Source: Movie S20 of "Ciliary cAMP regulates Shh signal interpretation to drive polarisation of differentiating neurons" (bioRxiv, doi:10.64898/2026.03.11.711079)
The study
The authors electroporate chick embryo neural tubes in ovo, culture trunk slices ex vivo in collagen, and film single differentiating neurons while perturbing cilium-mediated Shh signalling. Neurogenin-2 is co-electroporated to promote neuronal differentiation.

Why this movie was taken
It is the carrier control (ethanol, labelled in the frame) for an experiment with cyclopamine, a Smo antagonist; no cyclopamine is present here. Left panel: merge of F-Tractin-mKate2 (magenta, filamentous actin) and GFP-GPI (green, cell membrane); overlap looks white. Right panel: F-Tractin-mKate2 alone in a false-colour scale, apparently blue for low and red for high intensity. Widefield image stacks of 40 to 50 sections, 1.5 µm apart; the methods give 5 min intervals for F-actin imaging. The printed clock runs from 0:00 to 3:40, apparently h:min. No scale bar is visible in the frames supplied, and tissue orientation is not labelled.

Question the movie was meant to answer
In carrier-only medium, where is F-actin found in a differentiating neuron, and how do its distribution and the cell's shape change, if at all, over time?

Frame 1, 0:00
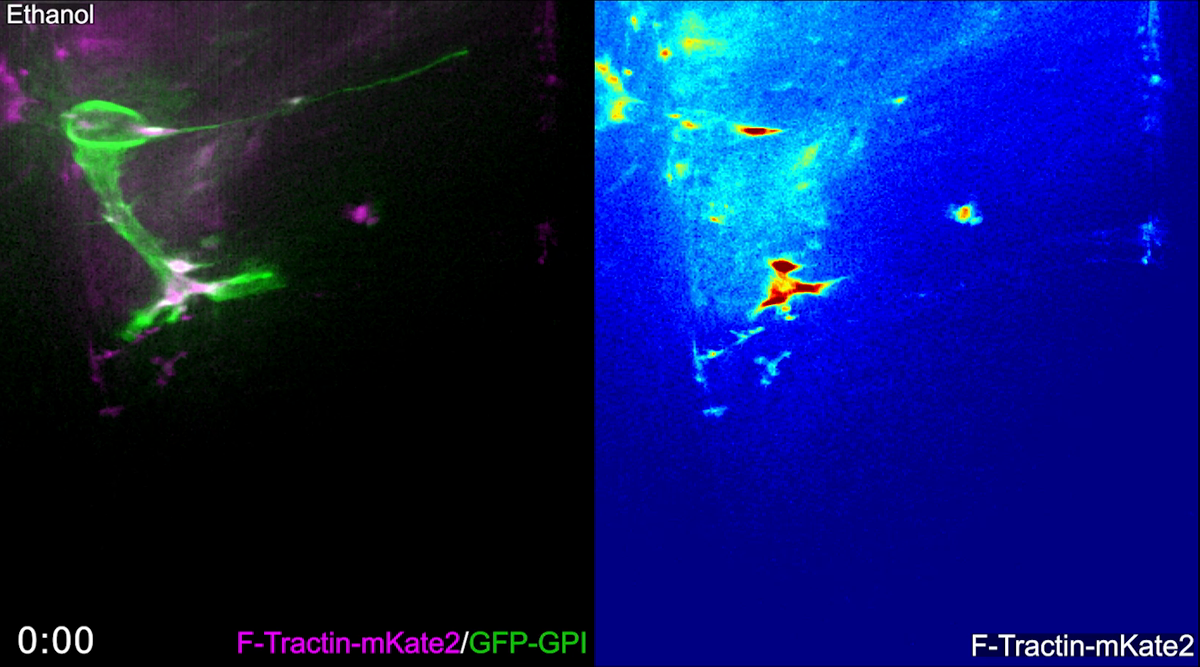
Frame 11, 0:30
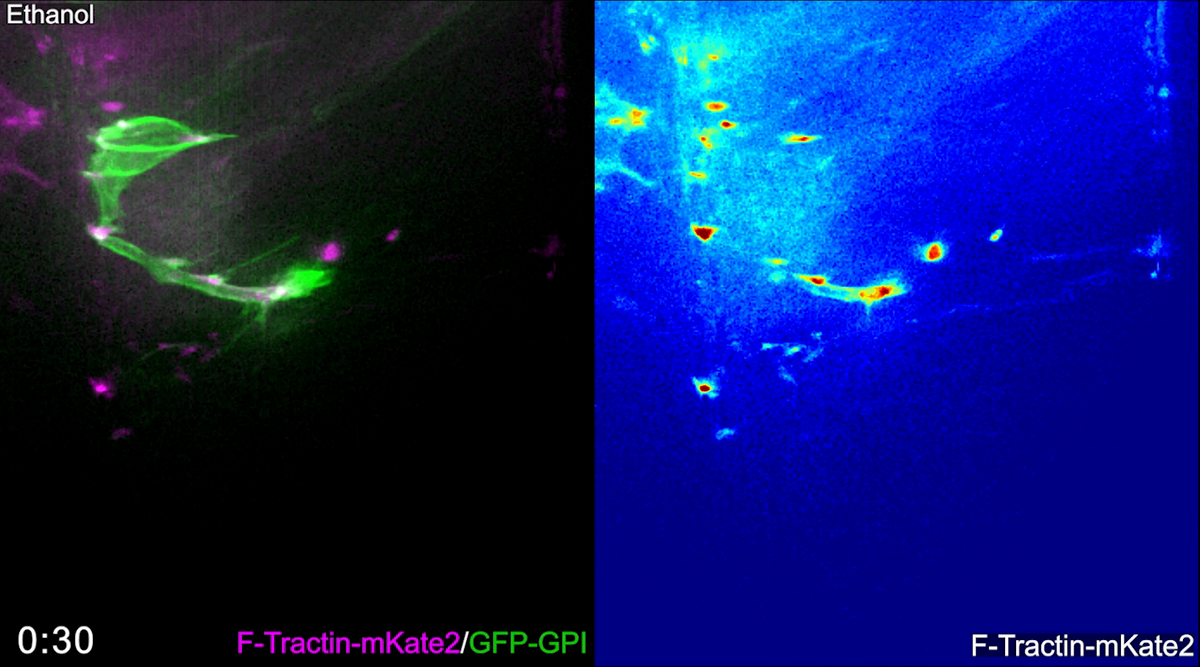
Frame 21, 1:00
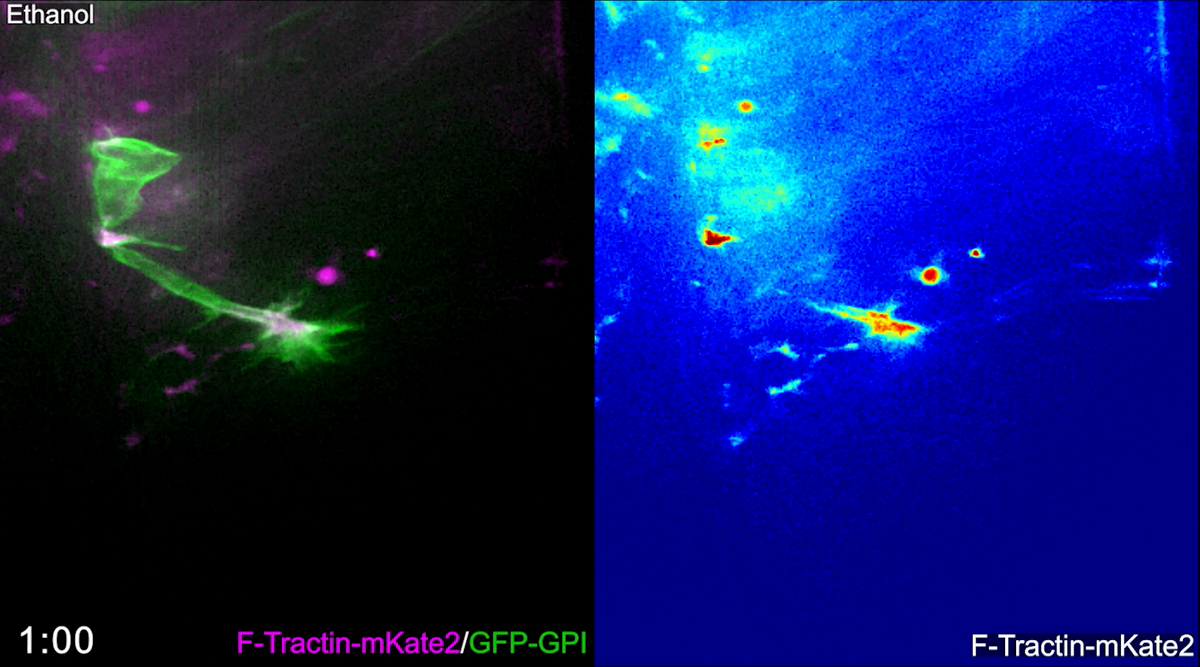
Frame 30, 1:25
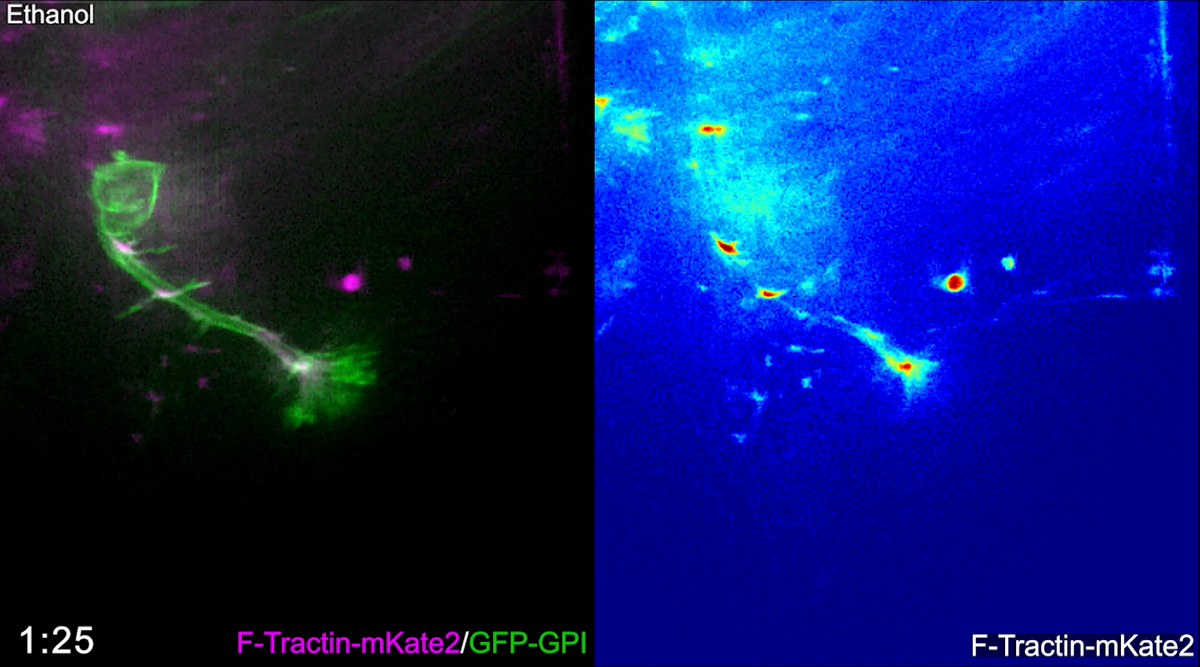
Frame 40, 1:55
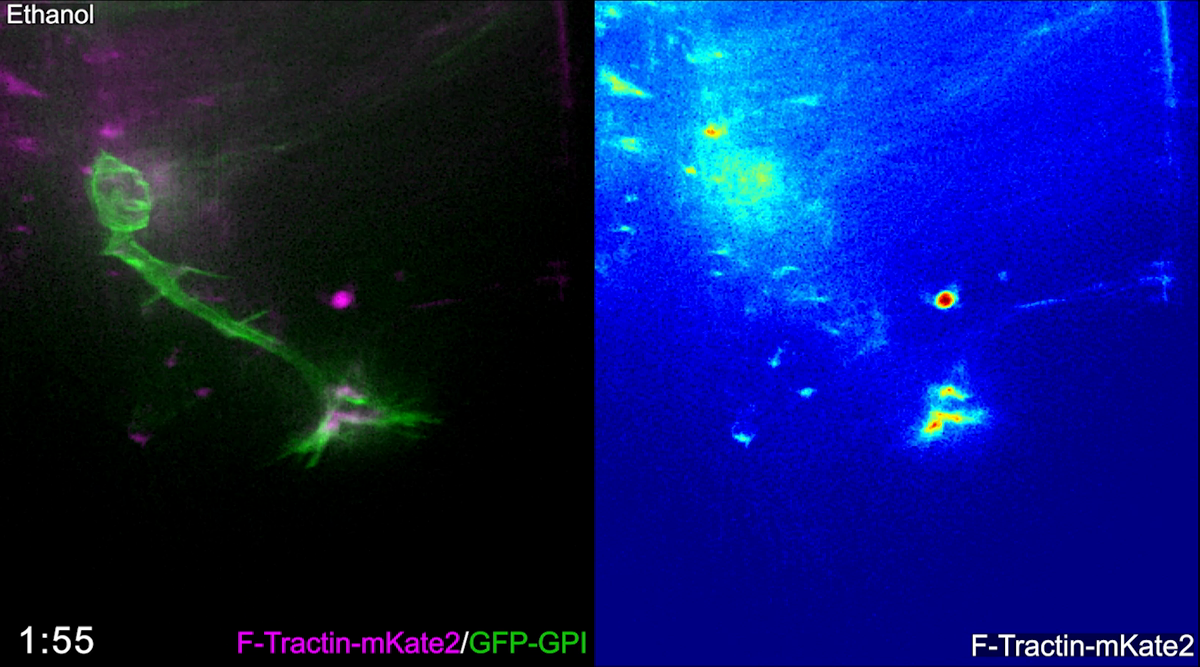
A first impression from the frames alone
The cell body first moves toward the retracting thin process, then moves the other way into the axon. Between 0:00 and 0:15 both edges of the cell body shift toward the thin process by roughly a third of a cell-body width, while the F-actin spots on the probable ventricular side and the future bend barely move. The body stretches along that axis and F-actin is strong at the process base. The shift stops as the process becomes a stub, and axon-directed movement follows at 0:50 to 1:25. The notes treat process loss and translocation as separate events and miss this early displacement. I infer a tug-of-war: a contractile or still-tethered apical process pulls the soma medially, and losing it frees the soma to move axonward. If so, process loss would gate translocation.

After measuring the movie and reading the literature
Neuron's cell body lurches inward, then returns
In one filmed newborn chick spinal neuron, the cell body stretched and shifted roughly 4 micrometres along its shrinking inner process within 15 minutes, then gave this back over about an hour, starting before the process had gone.

What cannot be tested comes first: this is one cell in a flattened movie without nuclear or myosin markers, and the proposed force and gating were never challenged experimentally. The one timing test available goes against gating.

At the start, the neuron has a growing axon and a long thin process, inferred to be its former apical attachment. The reader saw the cell body move toward this process. That movement is real. Raw tracking gives +42 px by 0:15, rear edge +28 and front +47. But the tissue also moves, +5 to +15 px. After local correction the contour still shifts +32 px, or +27 against the worst landmark, with rear +18 and front +37. With a scale estimated from Figure 4D, this is 4-5 um. The front moves twice as far as the rear, so stretching contributes about as much as displacement.

The event coincides with rapid shortening of the process. F-actin at its base advances by 0:10 and then falls back, while the tip recedes (by eye). Flow of the body into a collapsing process, or a pull from it, would both fit.

The return does not wait for process loss. Net shift peaks at 0:15 and declines from about 0:20, whereas a stub remains until about 0:35. There is no recoil when it vanishes. The body is back at its starting lateral position by about 1:20, without overshoot, and its 43 px of axonward travel is largely shared by tissue moving 5 to 35 px.

The whole-body shift repeats in 0 of 5 other movies. Reversible stretching appears in 2 of 5: S2, 58 to 84 px, and S18, 72 to 120 and back to 71 px. S18 shows no retracting process, which weakens any special link with retraction. In S1 a nearby spot shares the movement. S14 and S21 are not comparable.

The paper shows this cell in Figures 4D and S4D and discusses actin and axon growth only. Rod photoreceptors make similar fast apical, slow basal movements, above 0.3 um/min (PMC8356022), and retinal ganglion cells retracting apical processes oscillate by 1-4 um (PMC1636330). What remains new is a single spinal example. It is modest: worth checking in the authors' unflattened stacks, and not evidence that process loss gates translocation.

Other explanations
1) Contractile, partly anchored process pulls the body (about 20%). For: tip and body converge, F-actin at base, rear edge advances. Against: tip already free and retreating fast; no snap-back when the process goes; no repeat of the whole-body shift. 2) Process loss gates axonward translocation (about 5%). Against: return begins before loss; no lateral overshoot; axonward travel largely shared with tissue. 3) Tissue drift or warping as whole cause (about 8%): explains about a quarter to a third of the raw displacement but leaves at least +27 px at 0:15; landmark depth is unknown. 4) Rotation or tilt in depth (about 17%): not excluded in a single flattened view; the axon shaft kinking the other way at 0:15 is compatible. 5) Motor-driven nuclear movement as in photoreceptors: not separable without a nuclear marker; counted within the best reading.

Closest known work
Nearest opened: PMC8356022 (by keyword): post-mitotic mouse rod nuclei/cell bodies move fast toward the apical side (above 0.3 um/min), then slowly back, dynein-dependent, repeatedly. Same: fast apical, slow basal, similar speed (here about 0.3 um/min, my scale). Differs: retina, permanently anchored apical process, nucleus tracked. PMC1636330 (by keyword): zebrafish retinal ganglion cells; axon starts during apical retraction, 1-4 um back-and-forth oscillations of the process; suggests axon tension tows the cell body. Differs: process length measured. PMC5653239 and PMC7252506, opened by keyword: chick spinal apical abscission and process retraction; no such body shift in passages read. PMC8460252 (abstract only): retained apical contacts drag progenitors; different cells. Left as new: one spinal neuron doing this after its process is released and while its axon grows.

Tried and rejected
Landmarks as fixed: rejected, they drift +5 to +15 px. Bead on the thin strand as an internal process marker: rejected, it persists on a background strand after the process is gone. Threshold-70 segmentation: rejected, merges with the axon. S1 as a repeat: rejected, a nearby spot (about x=122 to 142) moves with the body. S18 tested with axon shaft and tissue edge: body lengthens reversibly, but rear edge relative to shaft fluctuates between -17 and +21 px without a clear lasting shift in 0:00-1:30; the tissue-edge detector became erratic after about 1:30 and was not used. Late landmark tracks (nearby cell, bead) with correlation about 0.4-0.6 not used. S14 has no long retracting process of this kind; S21 is cyclopamine with large drift. Two scripts failed and were redone.

